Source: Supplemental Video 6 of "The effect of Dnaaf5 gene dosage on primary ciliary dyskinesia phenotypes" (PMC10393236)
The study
The authors used CRISPR-Cas9 in C57BL/6 mice to make a missense allele (MIS, C498F, copying a variant from patients with primary ciliary dyskinesia) and a frameshift null allele of Dnaaf5, a cytoplasmic factor that helps assemble dynein motors for cilia and flagella. They compare allele combinations in several tissues that carry motile cilia or flagella.

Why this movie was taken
It is the wild-type (WT/WT) sample in the sperm part of the study, the reference for a matching movie of MIS/MIS sperm. Sperm were taken from the cauda epididymis; in the study, motility was measured by computer-assisted sperm analysis. It is a single greyscale transmitted-light view with no fluorescent marker and no labels. The paper does not say what the round bright objects and clumps in the field are. Frame interval, duration, scale and whether this sample was treated to induce capacitation are not given for this movie.

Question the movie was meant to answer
Do sperm of this genotype move, how many of them, and in what way (in place or travelling across the field)?

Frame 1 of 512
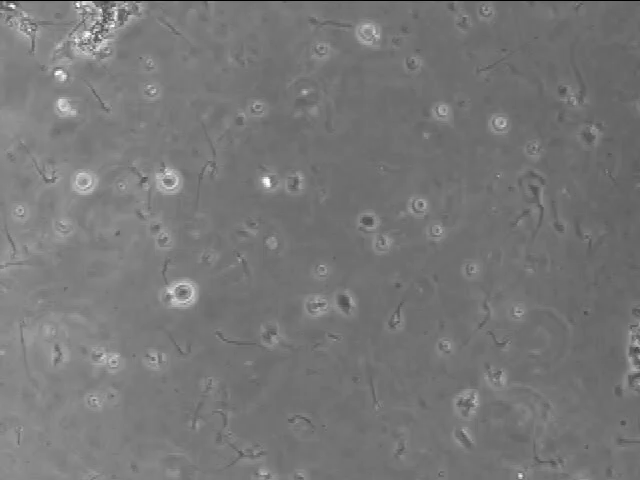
These are mature mouse sperm released from the cauda epididymis, where sperm are stored after acquiring the capacity to swim. Each has a hooked head carrying the DNA and a long flagellum: a mitochondria-packed midpiece, then the principal piece, built around a 9+2 axoneme. Axonemal dyneins, powered by ATP, slide neighbouring microtubule doublets, and because the doublets are tethered, sliding becomes bending; dynein activity alternating between opposite sides sends waves toward the tip. DNAAF5 helps assemble these motors in the cytoplasm before they are installed. This wild-type sample, with two normal Dnaaf5 copies, therefore sets the baseline for how many sperm beat and whether their beating carries them forward.

At this moment dozens of sperm lie dispersed at varied orientations, some straight and others bent, with a few touching round bodies or one another. The thicker, darker stretches are probably midpieces, and the finer parts of the tails fade from view, through thinness, focus or possibly fast beating. Curved flagella fit a bend caught mid-stroke, but an immotile tail can also be fixed in a curve, so one frame cannot separate live beating from stillness. The round bodies may be shed epithelial or blood cells, immature germ cells or droplets; their identity is unknown.

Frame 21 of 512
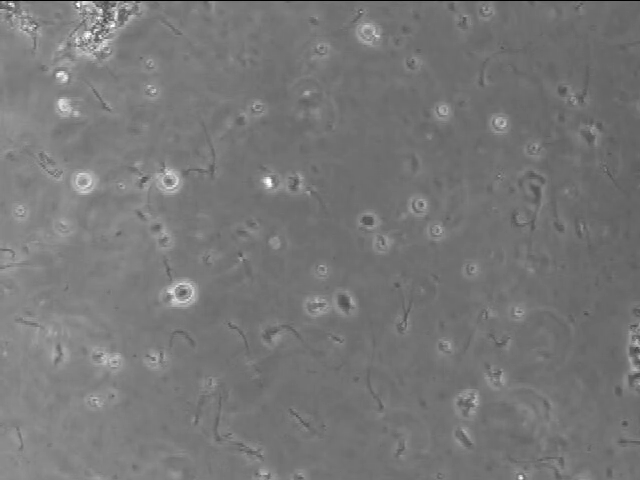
The wild-type axonemes are working: many sperm bend and re-bend their flagella, while the round bodies and several straight sperm hold their positions. That contrast rules out bulk fluid flow as the main cause and points to internally generated bending, with dyneins probably sliding doublets first on one side and then on the other. Beside one round body, a sperm folds from a hooked shape into a tight hairpin. Nearby, a flagellum swings from hanging below a straighter neighbour to projecting sideways, with its bend staying near the neighbour, so it may be stuck there and pivoting. Others elsewhere go from straight to strongly curved.

A few sperm also shift a short way, but most activity so far is beating or turning in place; adhesion to the glass or to other cells could hold back working tails. The deep bends resemble hyperactivated beating, but without a known capacitation state or a full beat cycle that remains a guess. The straight sperm near the bright bodies barely changes, so even this wild-type sample includes inactive or stuck cells.

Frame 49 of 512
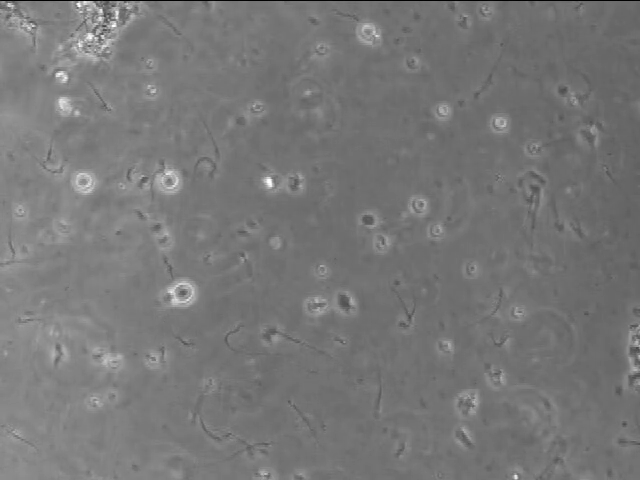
Wild-type flagella now show bends reversing, stronger evidence for active beating than bending alone. Beside the round body, the swinging segment goes from a right angle to a smooth hook, then curls the opposite way into an arch, while the thin stretch above it barely moves. Probably dyneins on one side of the axoneme give way to those on the other. The hook briefly lines up with that stretch as if continuous, but as the arch forms their meeting point lies partway along the stretch and a short stub is left below it. This favours two sperm in contact: a quiet one, and an active one with its thicker end lying beside the quiet one's base.

The nearby hairpin opens as one arm swings out around an almost fixed bend, which suggests adhesion. Another sperm, just above a large round body, kinks and straightens again, and one toward the opposite side alternates between hooked and straight before tilting the other way. Most active cells remain close to where they started over this short interval. The straight sperm near the bright bodies remains still.

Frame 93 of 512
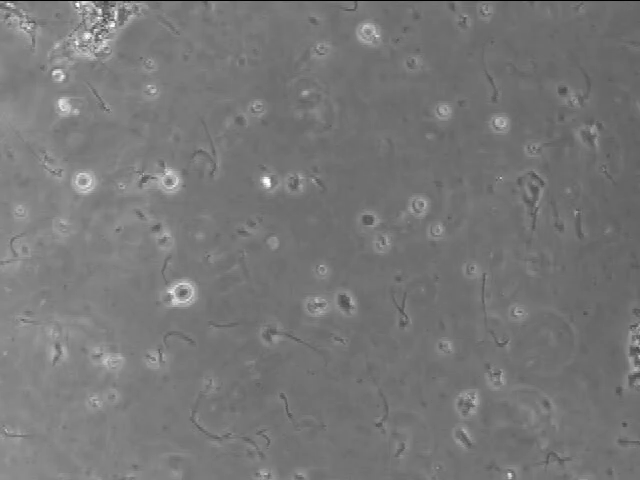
The wild-type axoneme is now seen repeating its stroke, as expected if dynein activity keeps switching sides. Beside the round body, the swinging segment unrolls from its arch, extends almost straight out at a right angle to the thin stretch, then curls back into nearly the same arch. Its shape changes smoothly and only once through this sequence, so the interval holds one full cycle of about 44 frames. The sperm just above the large round body kinks and straightens about every 15 frames, roughly three times as often, so cells in the same medium keep very different rhythms. The thin stretch stays put throughout.

The V-shaped sperm in mid-field closes into a loop and reopens around a nearly fixed base. Another, curved to one side of it, straightens and turns its leading end toward a nearby round body. The long curved sperm beside the clump-attached tail swings over in a wide arch and ends lying along a new line, so it has turned and not vanished. A short piece beside the paired bodies sharpens into view from a blur in about the same place, so a focus change is likelier than arrival. The straight sperm near the bright bodies remains inactive.

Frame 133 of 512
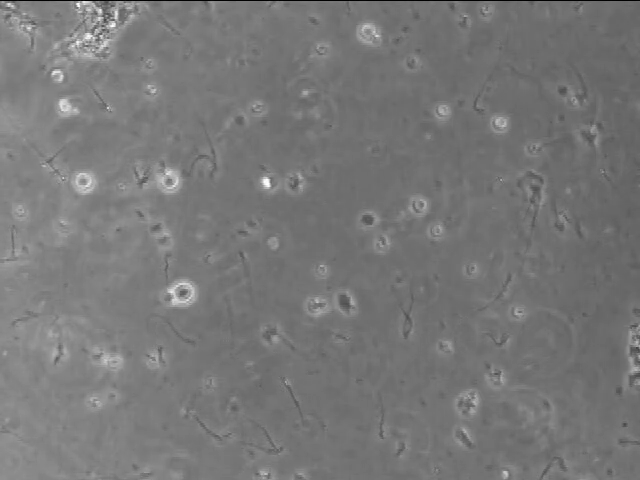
Cauda sperm of normal genotype keep beating around nearly fixed points, so their axonemes convert dynein work into repeated swings. The sperm beside the round body shows this most fully: its arch straightens outward, becomes a low J curving the other way, flattens, then returns to an arch, while the thin stretch barely shifts. It again takes about 44 frames, and the shapes follow each other smoothly, so this is one beat and not several run together. The ordered reversal and recovery supports alternating dynein activity.

Other cells act similarly. Near the neighbouring round body, a folded flagellum opens until one arm stands at a right angle; the sperm nearest the field edge goes from hooked to straight on a fixed base. The long sperm on the opposite side curls over and re-extends at a new angle.

Not every cell is held. Low in the field, a sperm leaves the tangle beside the L-shaped tail with its thicker end in front, and another works along the lower edge; both advance as they bend. The piece beside the paired bodies blurs where it lies, more like loss of focus than departure. The straight sperm near the bright bodies stays inactive.

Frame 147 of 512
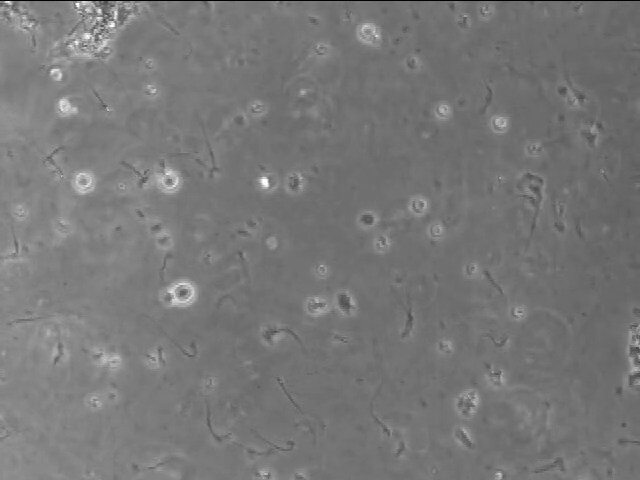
The wild-type sperm are carrying out graded swings, with bends forming and relaxing in order. Beside the round body, the held flagellum's arch widens, lifts and flattens, ending extended toward that body while the thin stretch barely shifts. Because the shape changes steadily in one direction, this looks like a single phase of a stroke, making missed beats less likely here. Dyneins are probably letting the old bend relax as sliding shifts to the other side of the axoneme.

The neighbouring V-shaped sperm curls inward, then throws one arm outward from its fixed base. The gently curved sperm below the large round body instead builds a hook at one end as the rest holds its line, so bending can be confined to part of the cell. Across the field, the reorienting sperm arches over and straightens to lean the opposite way, its lower end near the same spot. These cells remain out of step, supporting independent motor activity over shared flow, but they gain little distance. The straight sperm near the bright bodies is still inactive.

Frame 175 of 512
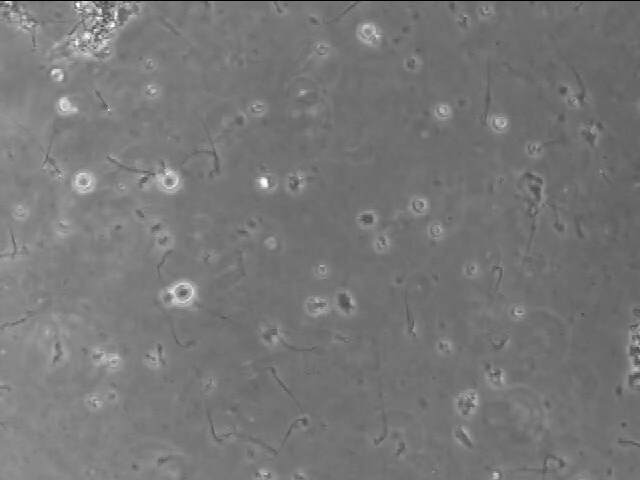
Wild-type sperm here complete whole strokes, and the order of the one touching the thin stretch is clear. From its flattened position it drops into a J, straightens across toward the round body, then rises into an arch like the one it left about 44 frames ago. The steps are continuous, so this is one beat, though no rate in seconds can be given. The arch now meets the thin stretch partway along, like a T, as expected of two sperm in contact.

Beside the same round body, the folded sperm throws its leading arm outward, arches, and extends away from the body into a nearly straight line, as dyneins unroll the fold. The line may include a second sperm lying end to end with it. Low in mid-field, a straight sperm keeps its line but slides along it, thicker end first: its beat is now producing forward movement and not only a swing.

Across the field, the reorienting sperm leans the opposite way, then folds tightly near its old position. At the upper edge, a sperm pushes into the field, front end first. The straight sperm near the bright bodies remains inactive.

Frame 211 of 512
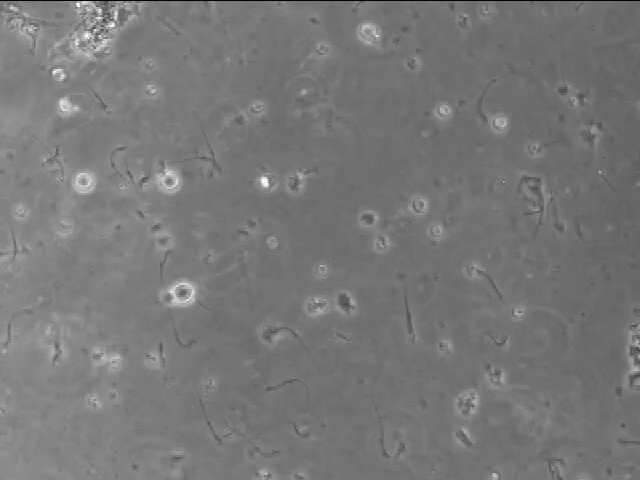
A wild-type sperm separates from its neighbour here, as its own dynein-driven bending would be expected to allow. Beside the round body, the long straight line divides: its outer part curls into a C with the thicker end in front, while the inner part hooks independently. These are two sperm that had lain end to end, and the outer one is now clear of the round body.

Other flagella go through most or all of a cycle. The sperm below the large round body sweeps its hooked end out sideways, arches over, swings down and re-forms nearly the same hook, taking about 36 frames. This corrects my earlier view that its bending was confined to one end. The flagellum beside the thin stretch drops from its arch into a V, then re-extends toward the round body.

The long sperm beside a round body across the field stays straight at first, then bends strongly, so a straight tail at one moment need not be inactive. The reorienting sperm unfolds and leans away near its old site. Wide swings round a fixed end probably reflect attachment in those cells. The straight sperm near the bright bodies still does not beat.

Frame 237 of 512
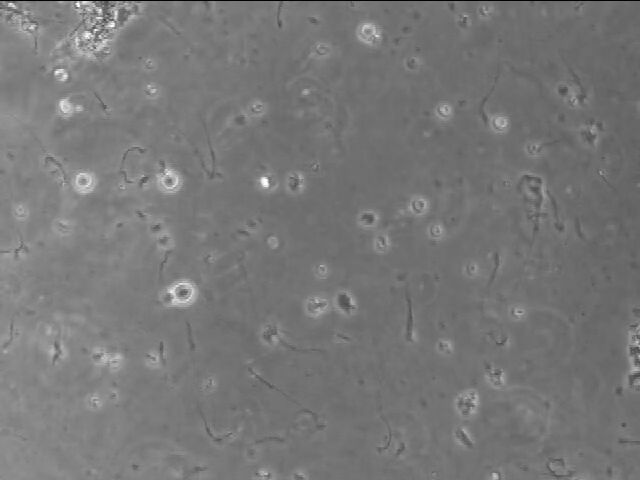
Wild-type flagella continue their reversing strokes, and the one beside the thin stretch now looks clearly like a separate sperm. From its extended pose it bends back, sweeps its arm out toward the round body again, then folds in until it forms a narrow V with the thin stretch. The meeting point shifts partway up the stretch and ends at its base, which favours two sperm in contact near that base.

In mid-field, the tail attached to a clump passes from an upward arch through straight to a shallow opposite curve, as expected if dynein-driven sliding switches sides. The sperm below it also reverses its curve, then straightens along a new diagonal, its front end farther on than before the arch.

Across the field, the long sperm that had been reorienting bends into an S and straightens at a steeper angle, its thicker end now past the level of the nearby round body, so it is gaining ground. At the upper edge a sperm swims into the field, front end first, its tail still crossing the edge.

The straight sperm near the bright bodies remains inactive.

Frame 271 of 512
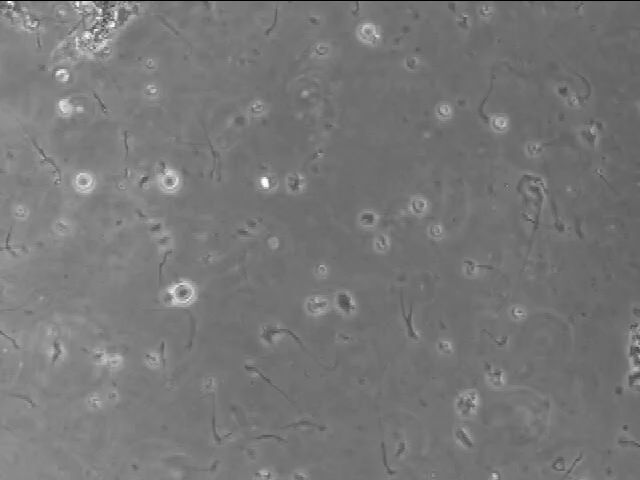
The clearest stroke here shows a bend moving along a wild-type flagellum, as expected when dynein-driven sliding passes down the axoneme. The sperm below the large round body hooks its thicker lower end, straightens on a diagonal, then arches the opposite way, and the bend ends up near its thin upper end. If the thicker end is the head and midpiece, this is base-to-tip travel.

Beside the smaller round body, two sperm that overlapped as one folded outline draw apart. The leading one straightens away from the body and then holds a nearly upright line, while the one behind folds into a hook and shortens. Each therefore keeps its own stroke, and the leading cell is moving off.

The clump-attached tail reverses from a shallow sag to an arch. In mid-field, a tail that looked single opens into a V, closes and reopens wider from a shared lower end; two sperm stuck there, or one folded tail, could explain it.

Some cells still beat about a fixed end, but others travel: the sperm along the lower edge keeps advancing. The straight sperm near the bright bodies remains inactive.

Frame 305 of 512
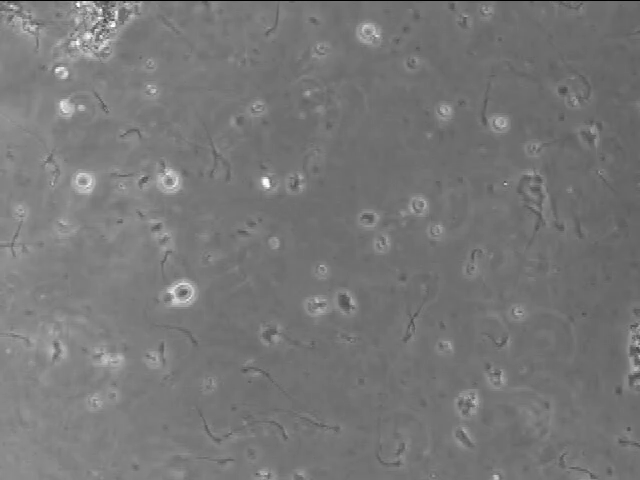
Wild-type axonemes here drive single cells within groups of touching sperm, as expected if each flagellum has its own dynein rhythm. At the base of the long thin tail, the active sperm's thicker end comes out on the far side, swings out sideways and back until both ends splay downward while the thin tail holds its line. This looks like one sperm working its way across a quiet one, with its tail still trailing on the original side. In mid-field, the V closes into a loop and then crosses itself as an X, which leans toward two sperm without excluding one folded tail.

Between two round bodies, what looked like one upright sperm is two cells. The leading one bends its front sharply sideways; the one behind unfolds and lies almost parallel to it across a gap.

Below the large round body, the sperm hooks again, then swings into an arch roughly at right angles to its former upright line. Cells such as this one mostly turn in place, while others are gaining distance. The straight sperm near the bright bodies stays inactive.

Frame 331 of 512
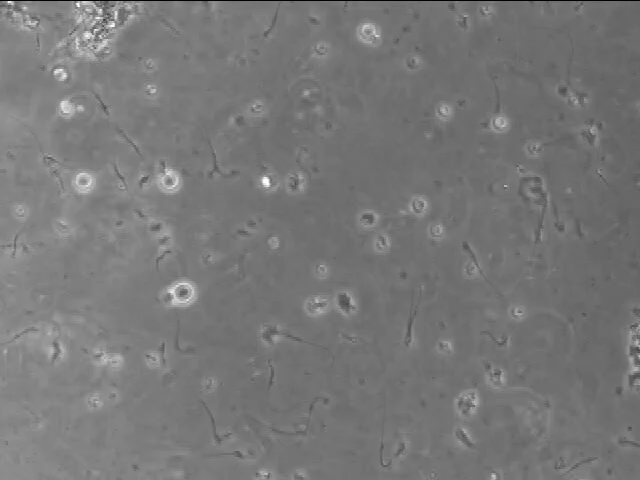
Each wild-type flagellum keeps its own stroke, as expected if its dyneins are regulated within its own axoneme. The sperm below the large round body steepens from an arch to upright, then curls its thicker lower end the opposite way into an L. The sperm nearest the field edge dips, flattens and rises about an almost fixed end, so sliding has probably switched sides in both.

Between the two round bodies, the rear sperm bends from horizontal into a C and returns upright while the dark piece beside it stays put. The leading sperm goes from an arch through a J to a long diagonal and now points toward the straight sperm near the bright bodies. At the base of the long thin tail, the two ends close to parallel, then splay in nearly opposite directions as the crossing sperm bends its front outward, strengthening the case for two sperm.

Across the field, a hooked sperm unfolds into a long diagonal with its front end beyond its round body. Low in the field, the sperm that left the tangle bends into a J and turns onto a new course. Distance is therefore gained in steps, between deep bends. The straight sperm near the bright bodies stays in place.

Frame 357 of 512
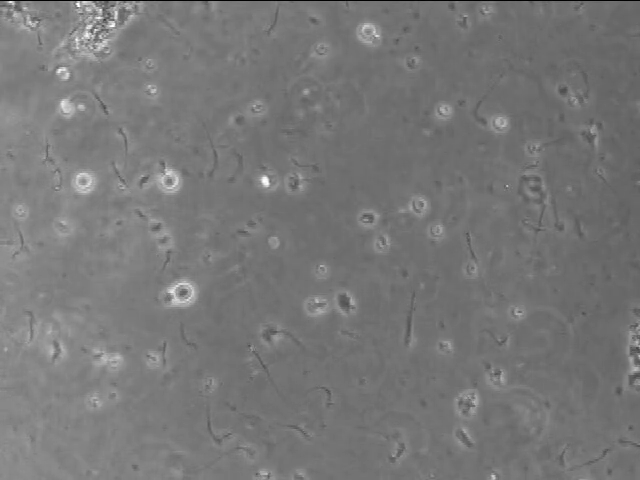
Flagellar beating now carries one wild-type sperm clear of another, motor work turned into displacement. At the base of the long thin tail, the crossing sperm stretches outward so the pair forms an X, draws its trailing part across, and ends as a separate curved segment with a clear gap, while the thin tail keeps its gentle arc in place. This makes a single folded tail unlikely.

The leading sperm that came from between the round bodies now lies just below the straight one near the bright bodies; it goes from a straight diagonal through a hook and a curl to upright. Beside its round body across the field, an upper sperm swings from upright to a long diagonal with a hooked lower end, which probably stays attached there. The mid-field V crosses over and closes to one line.

Near the lower edge, a J-shaped sperm curls around a dark body and stays visible against it, so this is contact and not departure. To one side, another sperm straightens out of its own J and moves on, front end first. The straight sperm near the bright bodies stays inactive.

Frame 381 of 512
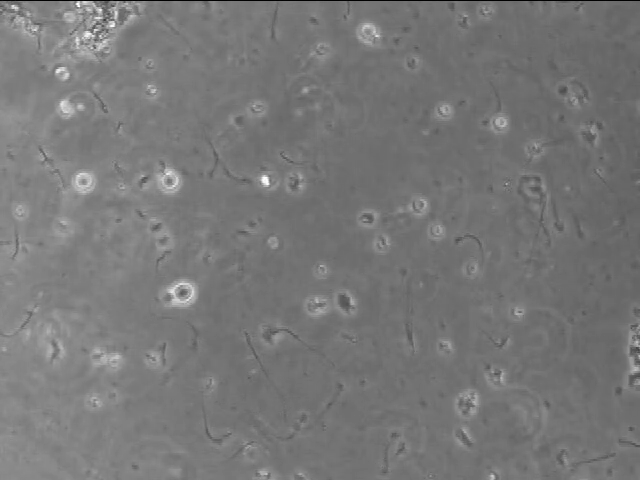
The wild-type sperm that crossed the thin tail keeps going, its flagellum still passing bends while its front reaches toward the bright body. It straightens, bends into a J and stretches outward until its trailing end lies over the thin tail, giving an inverted Y. Its front end is now farther away than before, so this is a trailing tail overlying its neighbour and does not show the two cells joining again.

The sperm below the straight one near the bright bodies hooks its upper end, folds it down and then leaves only a short remnant in view. Its flagellum has probably beaten out of the focal plane, a reminder that bending in three dimensions can mimic shortening or departure.

Across the field, a sperm whose rear half lies over a round body goes from straight to a deep arch, its front swinging toward the next round body; it reached this position by swimming and need not be attached. The mid-field V briefly shows two parallel tails, strengthening the two-sperm reading. A curved sperm appears near the field edge, but its route is unseen. The straight sperm near the bright bodies remains inactive.

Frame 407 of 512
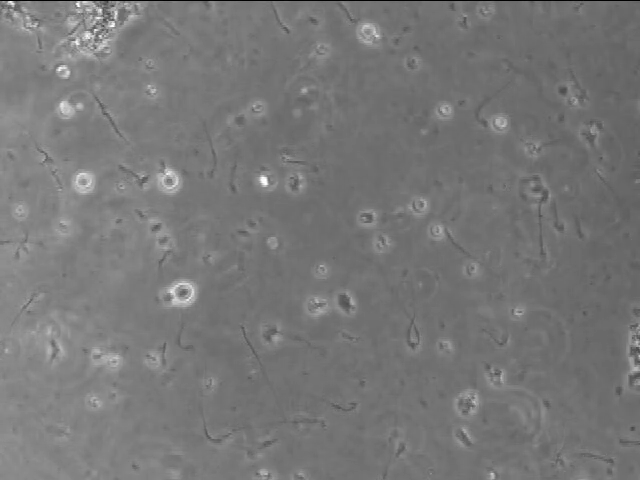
A travelling wild-type sperm reaches the straight one near the bright bodies. The remnant below it returns as an L as its flagellum beats back into focus, unfolds through a curve and lines up with the straight piece until they look like one continuous diagonal. The newcomer approached across open fluid and its front only now reaches the straight piece, so these are two cells lying end to end, and the straight one can still be called inactive.

The sperm forming the loose arm of the inverted Y bends away from the thin tail, arches, fades and ends nearly parallel to it across a clear gap, so no lasting link holds them.

The mid-field pair opens from one line into a V, crosses, then bows into a closed loop around its shared lower end. Between the round bodies, the sperm left behind curls into a C and extends to meet the dark piece. Across the field, a long sperm swings its front up to the next round body and stops with its tip against it. Some cells therefore turn in place while others cover distance until they meet an obstacle.

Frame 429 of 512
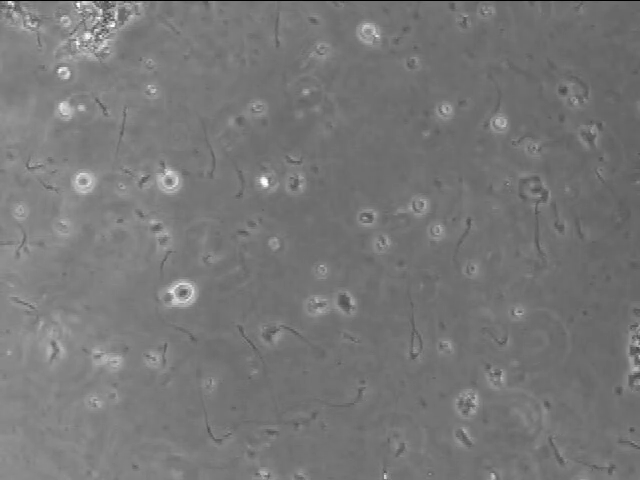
The two pieces near the bright bodies part again, as expected of two wild-type sperm and not one. The lower sperm kinks where they meet, its upper end sticks out beside the straight piece to form a small Y, and it then curls into a C, unrolls and finishes upright across a gap. The ordered bend and relaxation probably come from the lower cell's own dyneins, while the straight piece beats little if at all.

Across the field, the sperm whose tip touched a round body swings from a straight diagonal through a C to upright, its front end moving away from that body. It swam up to the body and was not fixed there, so the contact was brief and its own bending has turned it off. The sperm near the field edge sweeps through upright to tilt the opposite way, and the mid-field pair closes its loop to a line and reopens it, with its joined lower end slightly farther along. In this interval the cells mainly change direction, one way a swimmer gets past an obstacle.

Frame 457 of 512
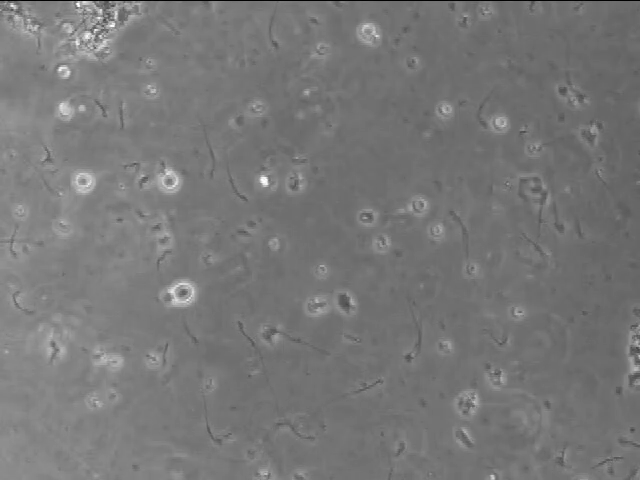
Wild-type flagella repeat their own recognisable strokes, as expected when dynein-driven sliding keeps alternating within each axoneme. The sperm below the straight piece hooks its upper end, tightens it and fades to a scrap before a short upright length returns, echoing its earlier hook-and-vanish sequence. The straight piece holds its line across a visible gap, which supports two cells and an out-of-plane beat by the lower one.

Below the large round body, the sperm hooks, straightens upright and returns to a diagonal near its starting place, probably about one cycle. The curved sperm left of the brightest body curls its lower end one way, then straightens and bends it the other, a clear reversal; it now lies well clear of the thin tail it crossed.

Across the field, the sperm that had turned off its round body curls over and straightens with its front back beside that body. It is a swimmer manoeuvring around an obstacle, although brief sticking cannot be excluded. The mid-field loop opens into two parallel tails, again favouring a pair. Cells beating round a fixed end and cells that change place are thus active side by side.

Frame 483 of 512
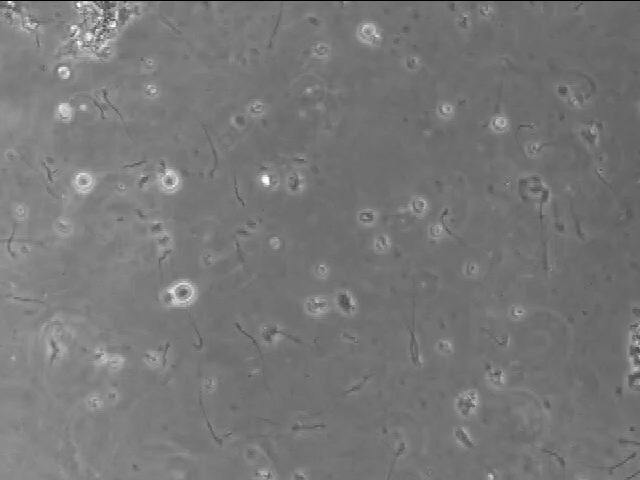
Beating carries one wild-type flagellum alongside its inactive neighbour, the best evidence that the two pieces near the bright bodies are separate sperm. The active cell tilts from upright, bends into a long curve, meets the straight piece in an inverted V and ends beside it as a second, nearly parallel line, with its front end farther on than before. The straight piece barely changes, so the movement probably comes from dyneins in the active cell alone.

The sperm left of the brightest body first steepens, then hooks its lower end, tightens the hook and straightens again. A bend building and relaxing in this order fits alternating doublet sliding. The mid-field pair closes into a loop, narrows to a line and loops again, so its rhythm repeats within this interval.

Across the field, the long sperm curls against its round body, lies across it sideways, and its front comes out on the other side as it drops to a diagonal; this could be temporary sticking or simply passing over. A sperm below the small dark bodies sharpens where it already lay as a blur, so it came into focus and did not arrive. Turning and forward movement are both present.

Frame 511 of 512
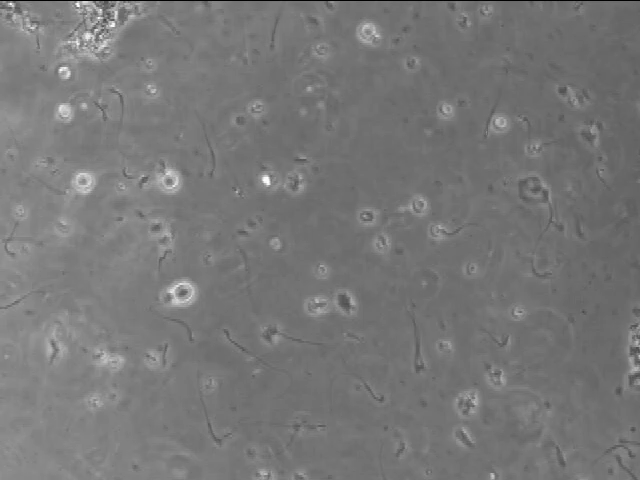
By the end of the movie, wild-type flagella are still reversing their bends, with no sign that dynein-driven beating is failing. Near the bright bodies, the active sperm hooks its upper end away from its neighbour, straightens through upright, then hooks toward it. This ordered reversal fits sliding switching sides of the axoneme, while the neighbour's short dark piece barely shifts.

The sperm beside the clump-attached tail flattens, curls into a J and returns to a diagonal near its first pose, probably about one cycle. In the lower mid-field, another steepens, arches over and settles on the opposite slant. The sperm left of the brightest body straightens, then shrinks to a scrap, probably bending out of focus. Below the clump across the field, a sperm that hung straight bends its lower end into a hook.

The active sperm near the bright bodies and the one beside the clump-attached tail both reached their present places by swimming, front end first, about as far as one cell is long or a little less. The baseline therefore holds cells that travel as well as cells that beat around a fixed end; the percentage motile still cannot be read.

